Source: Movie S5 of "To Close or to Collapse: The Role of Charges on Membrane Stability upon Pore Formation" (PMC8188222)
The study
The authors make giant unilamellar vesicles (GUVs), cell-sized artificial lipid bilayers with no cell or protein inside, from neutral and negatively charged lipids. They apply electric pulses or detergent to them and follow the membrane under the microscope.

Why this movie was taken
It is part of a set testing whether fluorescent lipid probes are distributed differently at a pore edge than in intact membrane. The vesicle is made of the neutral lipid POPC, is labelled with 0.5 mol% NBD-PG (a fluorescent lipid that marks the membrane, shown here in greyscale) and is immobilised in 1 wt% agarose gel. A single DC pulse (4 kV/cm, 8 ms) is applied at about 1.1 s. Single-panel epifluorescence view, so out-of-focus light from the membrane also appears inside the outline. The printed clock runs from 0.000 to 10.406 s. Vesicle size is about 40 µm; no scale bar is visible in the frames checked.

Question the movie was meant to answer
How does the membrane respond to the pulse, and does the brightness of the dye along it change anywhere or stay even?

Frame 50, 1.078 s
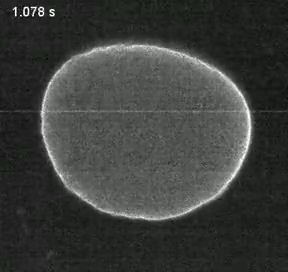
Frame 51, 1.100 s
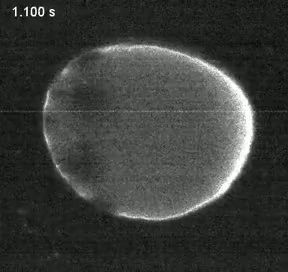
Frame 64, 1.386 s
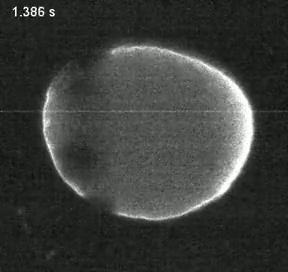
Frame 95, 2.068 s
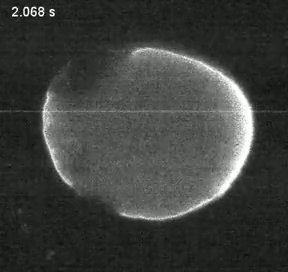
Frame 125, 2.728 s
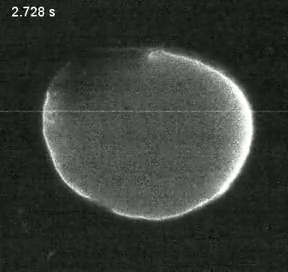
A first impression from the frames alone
The membrane fails in a belt around one pole while the polar cap survives. In frame 51 the NBD-PG contour is broken on both sides of one pole. Dark patches inside the outline lie between the breaks and partly join by frame 64, so the damage may form a collar around a surviving cap. The opposite pole shows no resolved hole. A simple charging model puts the highest transmembrane voltage at the poles, so a hole centred on the pole might be expected. From general knowledge, electroporation models predict many small pores at a strongly driven pole, which leak current and clamp the voltage, and larger pores at the border of that region. Neutral phosphatidylcholine vesicles have also been reported to form large pores mainly on one electrode-facing side. A visible collar would be a direct image of that prediction, but the field direction is not marked here and the gel could decide where the membrane tears.

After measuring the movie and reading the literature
Electric pulse punches holes around vesicle's end cap
In one lipid bubble, the first frame after a strong electric pulse shows its four largest holes spaced around one end at a similar distance from the tip, with smaller gaps nearer the tip, most of which close within about a tenth of a second.

The tests that would settle this, 3D imaging, known or reversed polarity, varied field strength and repeat vesicles, cannot be run on these files. What follows is one vesicle and one pulse.

A strong pulse should charge a vesicle's membrane most at the two poles facing the electrodes, so a hole at the pole is the simple expectation. Here the first frame after the pulse differs. None of 50 earlier frames has a gap in the outline; frame 51 has six, all on the left. Two dark patches about 6 µm wide lie inside the outline, at 0.26 and 0.33 of their earlier brightness, while the centre is unchanged.

After shape correction the patches lie 52-59° from the left pole and the two large rim gaps are centred at 49-60°. The four large openings therefore share a rough latitude. Two corrections to the first reading are needed. The belt is broken, with membrane between the patches keeping 0.4-0.7 of its brightness in most early frames. And the cap does not escape: its rim falls to 0.56. Of four smaller gaps nearer the pole, three are gone by frame 56, about 0.11 s later, and one merges with the upper large gap.

Modelling puts most pores at the poles and the largest at the border of the porated zone (PMC9646573), which resembles this order. I give it about 40%. Loss on the left and gain on the right are nearly opposite, which suggests a horizontal field, but direction and polarity are not marked.

Much speaks against a firm claim. Four random holes would share such a narrow latitude in 4-9% of cases, and the test was chosen afterwards. The estimated voltage is still 4.1 V at 70°, so 55° need not be the border. The upper opening grew towards the pole. Under the same pulse, Fig. S5 A and D show single openings near the pole. None of four other movies shows a collar, though all are charged vesicles under a shorter pulse. The gel, or simple faster closure of small gaps, could explain the pattern.

In the passages read, the source paper cites this movie only to say that dye does not gather at pore rims. I found no image of such a collar in the related papers opened in part; two key older papers could not be opened. What is left as new is a possible picture of border pores in one vesicle. If that reading is right, the holes should move away from the pole as the field rises; gel-set tears should not.

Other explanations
1. Holes over the whole hemisphere, small ones closing first because they are small, latitude match partly chance (30%). For: small gaps on the cap in frame 51, one small gap merging with a large one, and the 4-9% chance rate. Against: all four large openings are centred at 49-60°.

2. The gel decides where the membrane tears or stays open (15%). For: non-spherical vesicle; a faint residue stays on the old outline at upper left (supplied frames). Against: damage lies on both sides of the brightening axis, though only roughly symmetric (49 against 60°). Untested.

3. Membrane or lipid swept towards the bright pole tears a ring (10%). For: left -49%, right +40%, total roughly kept. Against: does not by itself predict small gaps on the cap. Untested.

4. Optical or display artefact, or bleaching (below 3%). Against: single-frame onset, unchanged centre, no false gaps; hole core 40 grey levels against 34 outside and 81 inside.

5. Pre-existing dye-poor zone (below 2%): absent from the pre-pulse mean.

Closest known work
Nearest opened: PMC9646573 (passages). It states, citing earlier modelling, that pore density peaks at the poles while the largest pores lie at the border of the porated regions. Same arrangement; a cell model without an image. Another passage of it places the highest pore density at the border, so its wording is not consistent. Left as new: a possible image of this order in one vesicle.

PMC5910485 (passages): Tekle's proposal of many small pores on the anode side and fewer larger ones on the cathode side. Concerns which pole, not latitude within one.

PMC5859178 (passages): macropores on cathode and anode sides of binary vesicles, seen for about one frame; no collar in passages read.

PMC4853705 (passages): gel-held vesicles form macropores that reseal, 150 µs pulse; no collar described.

PMC6544639 and PMC10919074 (passages): macropores; no collar described.

Recalled only, not tested: Tekle 2001 and Krassowska & Filev 2007; guessed ids were not open.

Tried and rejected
Continuous belt: rejected, membrane remains between holes. Cap untouched: rejected, it drops to 0.56 with gaps in frame 51. All small gaps closing: corrected, three of four closed and one merged. Both near and far walls open: ratios below 0.5 suggest it, but there is no clear half-height step on closure and display linearity is unknown, so left open. Significance of the shared latitude: dropped, 4-9% by chance and post hoc. Polarity from the negative dye gathering at right: not claimed, since membrane transport could also do it.

